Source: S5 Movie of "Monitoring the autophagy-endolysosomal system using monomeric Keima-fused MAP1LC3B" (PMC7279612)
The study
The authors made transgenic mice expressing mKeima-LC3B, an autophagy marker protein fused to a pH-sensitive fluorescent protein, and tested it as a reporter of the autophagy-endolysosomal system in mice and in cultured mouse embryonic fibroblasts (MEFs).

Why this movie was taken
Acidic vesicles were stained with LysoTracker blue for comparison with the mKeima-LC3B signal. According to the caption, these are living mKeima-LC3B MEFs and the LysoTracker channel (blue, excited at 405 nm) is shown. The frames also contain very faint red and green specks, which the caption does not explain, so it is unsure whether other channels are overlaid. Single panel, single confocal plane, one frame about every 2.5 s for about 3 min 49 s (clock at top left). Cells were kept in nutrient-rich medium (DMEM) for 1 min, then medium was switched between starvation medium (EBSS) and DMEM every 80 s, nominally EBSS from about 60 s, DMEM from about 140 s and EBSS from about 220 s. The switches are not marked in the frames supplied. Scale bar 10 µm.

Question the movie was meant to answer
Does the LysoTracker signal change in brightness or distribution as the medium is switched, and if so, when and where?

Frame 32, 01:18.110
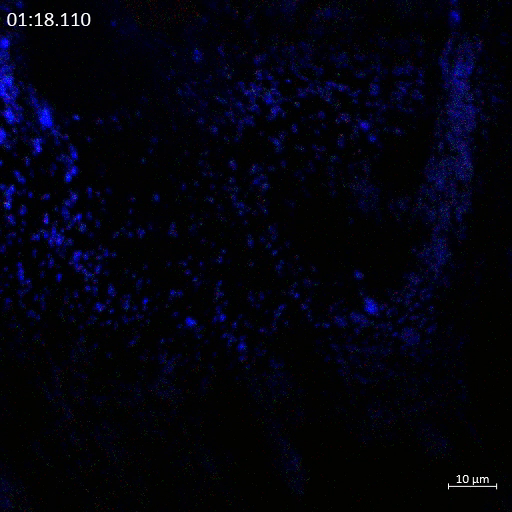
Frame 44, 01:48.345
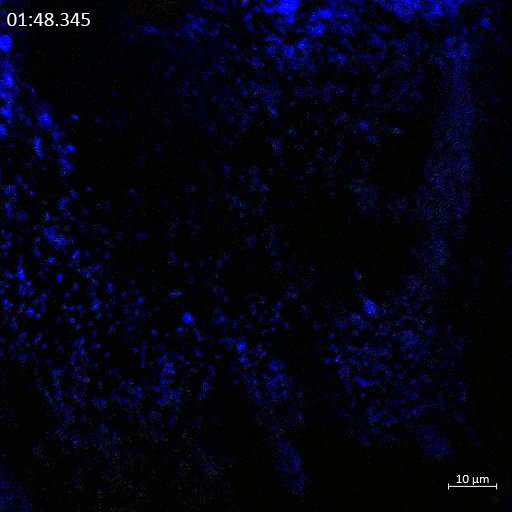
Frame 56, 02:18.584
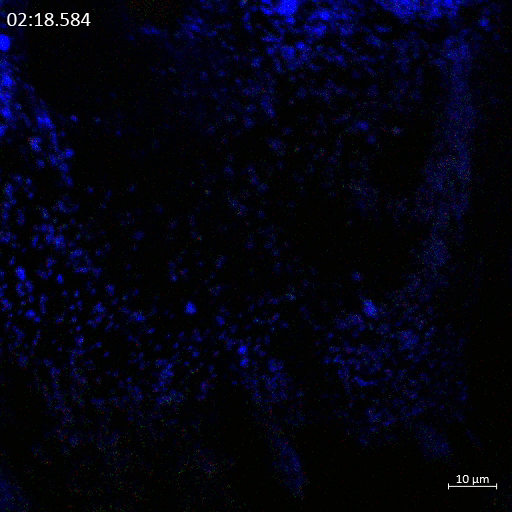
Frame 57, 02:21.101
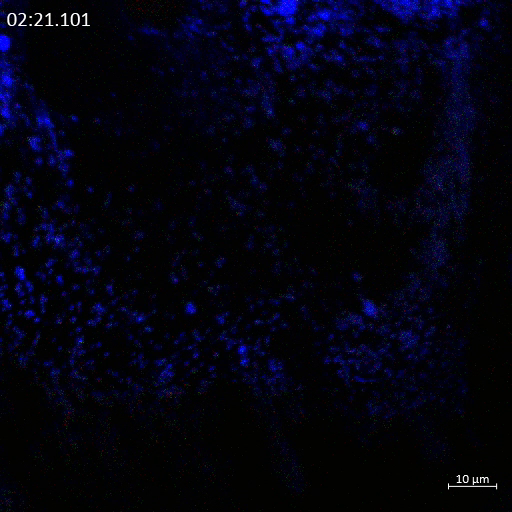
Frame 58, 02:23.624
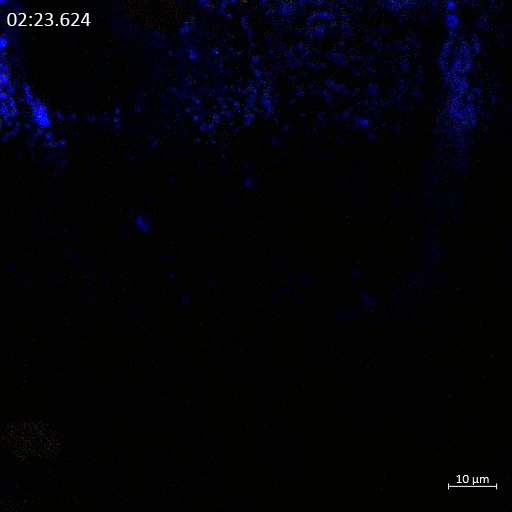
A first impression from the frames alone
LysoTracker level rises after EBSS and falls after DMEM within seconds, in opposite directions and in every territory once focus settles. Seen: after the EBSS exchange total signal settles about 13% above the late fed level by 1:33-1:48, with every territory above it. After the DMEM exchange it settles about a quarter below the fed level, and matched vesicles are about a third dimmer at 3:08 than at 2:31. Established: mTORC1/V-ATPase control of lysosomal pH is measured over tens of minutes, so a step within seconds is too fast for classical amino acid sensing. Inference: the medium may act directly on cytosolic and vesicle pH or volume through bicarbonate/CO2, ions, temperature or osmolarity. The pH gradient of acidic vesicles would then follow the bath almost at once. Focus change and bleaching still contribute, and LysoTracker alone does not measure pH.

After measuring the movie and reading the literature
LysoTracker signal shifts within seconds of medium swap
In two fields of mouse fibroblasts, a dye for acidic compartments brightened when rich medium was swapped for starvation medium and dimmed when rich medium returned, as the paper itself already states; why this happens so fast was not tested.

Two limits first. No movie exchanges the same medium while imaging LysoTracker, and all LysoTracker movies are single planes. The direction of the response is therefore well supported, but the size of the rise in this movie is not.

The acid-compartment dye follows the medium in 4 of 4 switches, two in each of two fields, and shows no comparable step in the one DMEM-only movie. In the main movie it rises about 12% into EBSS, and matched vesicles then fall by a third in DMEM. Cell-free background shows which solution is present; the dye follows it within about two frames, near 5 s, in the opposite direction, so bath glow is not responsible. Disturbances that left the old medium in place changed the signal by -7% to +2%.

The fall covers 98% of tiles. The rise covers 89% of tiles early and 77% late, and matched vesicles in the left crowded region do not rise (x0.98), so 'every territory' is too strong. S7 also drifts by about a fifth and recovers within DMEM, more than the main-movie rise, so focus could account for much of that rise. The final level below the fed state is not informative: DMEM-only cells lose a similar fraction and S7 returns to x0.97.

In S7 the two mKeima channels move apart, which focus and bleaching cannot do. The ratio shift is similar in puncta, one diffuse area and one nucleus-like area. I infer a cytosolic pH contribution, but out-of-focus light is an alternative, and some results disagree: LysoTracker-poor, mKeima-bright regions show no blue rise, and one round cell's dye stays high after its ratio reverts.

The cause is untested. The argument that mTORC1/V-ATPase control is too slow fits published 20-60 min changes. A faster known route is glutamine-derived ammonium, acting within 60-90 s in MEFs and L929 cells, still slower than here. Bicarbonate alone is weakened by a negative result in HEK293 cells.

The paper already states the LysoTracker response and shows it in Fig 7B and S4 Fig, without measuring it, and calls its speed unexplained. Its response letter says LysoTracker did not change, though for a movie I cannot identify. S5 resembles the wild-type inset of S4 Fig by eye; if so, the response needs no reporter. The finding is real in direction and belongs to the source paper.

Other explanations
1) Focus/tilt plus bleaching as the whole story (about 8%; for the size of the main-movie rise alone, about 35%). For: visible tilt, the S7 excursion without a switch, S6 decline. Against: falls of -0.40 and -0.42 beyond the S6 range, opposed mKeima channels.
2) Dye availability rather than pH: serum binding, free dye, weak-base partition (about 20% for the blue steps). For: diffuse blue also steps (22.9, 27.4, 18.6); the methods passages read do not say whether exchange media carried dye. Against: mKeima, a protein, moves in the same direction.
3) Classical mTORC1/V-ATPase control (about 7%). Against: published shifts after 1 h starvation and 30 min refeeding, V1 release within 20 min (PMC9385660).
4) Fast amino acid or calcium signal on V-ATPase or a proton leak, the authors' proposal (about 10%). For: they report that prior chloroquine abolishes the mKeima response (S16 Movie, text only). Against: they also report a fast transient acidification in DMEM to EBSS+CQ; chloroquine would clamp the gradient under a bath mechanism too.
5) Bicarbonate/CO2 alone (about 12%, inside the 55%). Against: bicarbonate buffers left lysosomal pH unchanged in HEK293 cells, NH4Cl raised it (PMC10068769).
6) mKeima bleed into blue: unlikely in the main movie, where red/green is about 2.2 grey levels above background.

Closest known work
PMC7279612 (opened, the source): the same observation in words and panels; only the LysoTracker measurement is added here.
PMC9819001 (opened), nearest independent paper: glutamine raises and its removal lowers lysosomal pH through ammonium, within 1 min in MEFs (LC3 probe) and 90 s in L929. Same direction and similar cells; differs in being a single-component change with ratiometric probes and a slower response. What remains beyond it: onset within about 5 s with a whole-medium swap, cause unknown.
PMC9385660 (opened): starvation/refeeding pH shift by mTORC1/V-ATPase in MEFs, over 20-60 min.
PMC10068769 (opened): NH4Cl, not bicarbonate, raises lysosomal pH in HEK293.

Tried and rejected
Fixed vesicle masks in the main movie: moving vesicles leave the mask, giving a false decline (52.5 to 46.8); the same bias affects the S7 puncta mask. Bath autofluorescence as cause: opposite sign. Main and S7 as one recording: different fields, correlation -0.07 to 0.14. Sub-fed dimming as over-alkalinisation: same loss in S6, not seen in S7. Third exchange (frames 89-91) as a further switch: background still reads DMEM at frame 92.

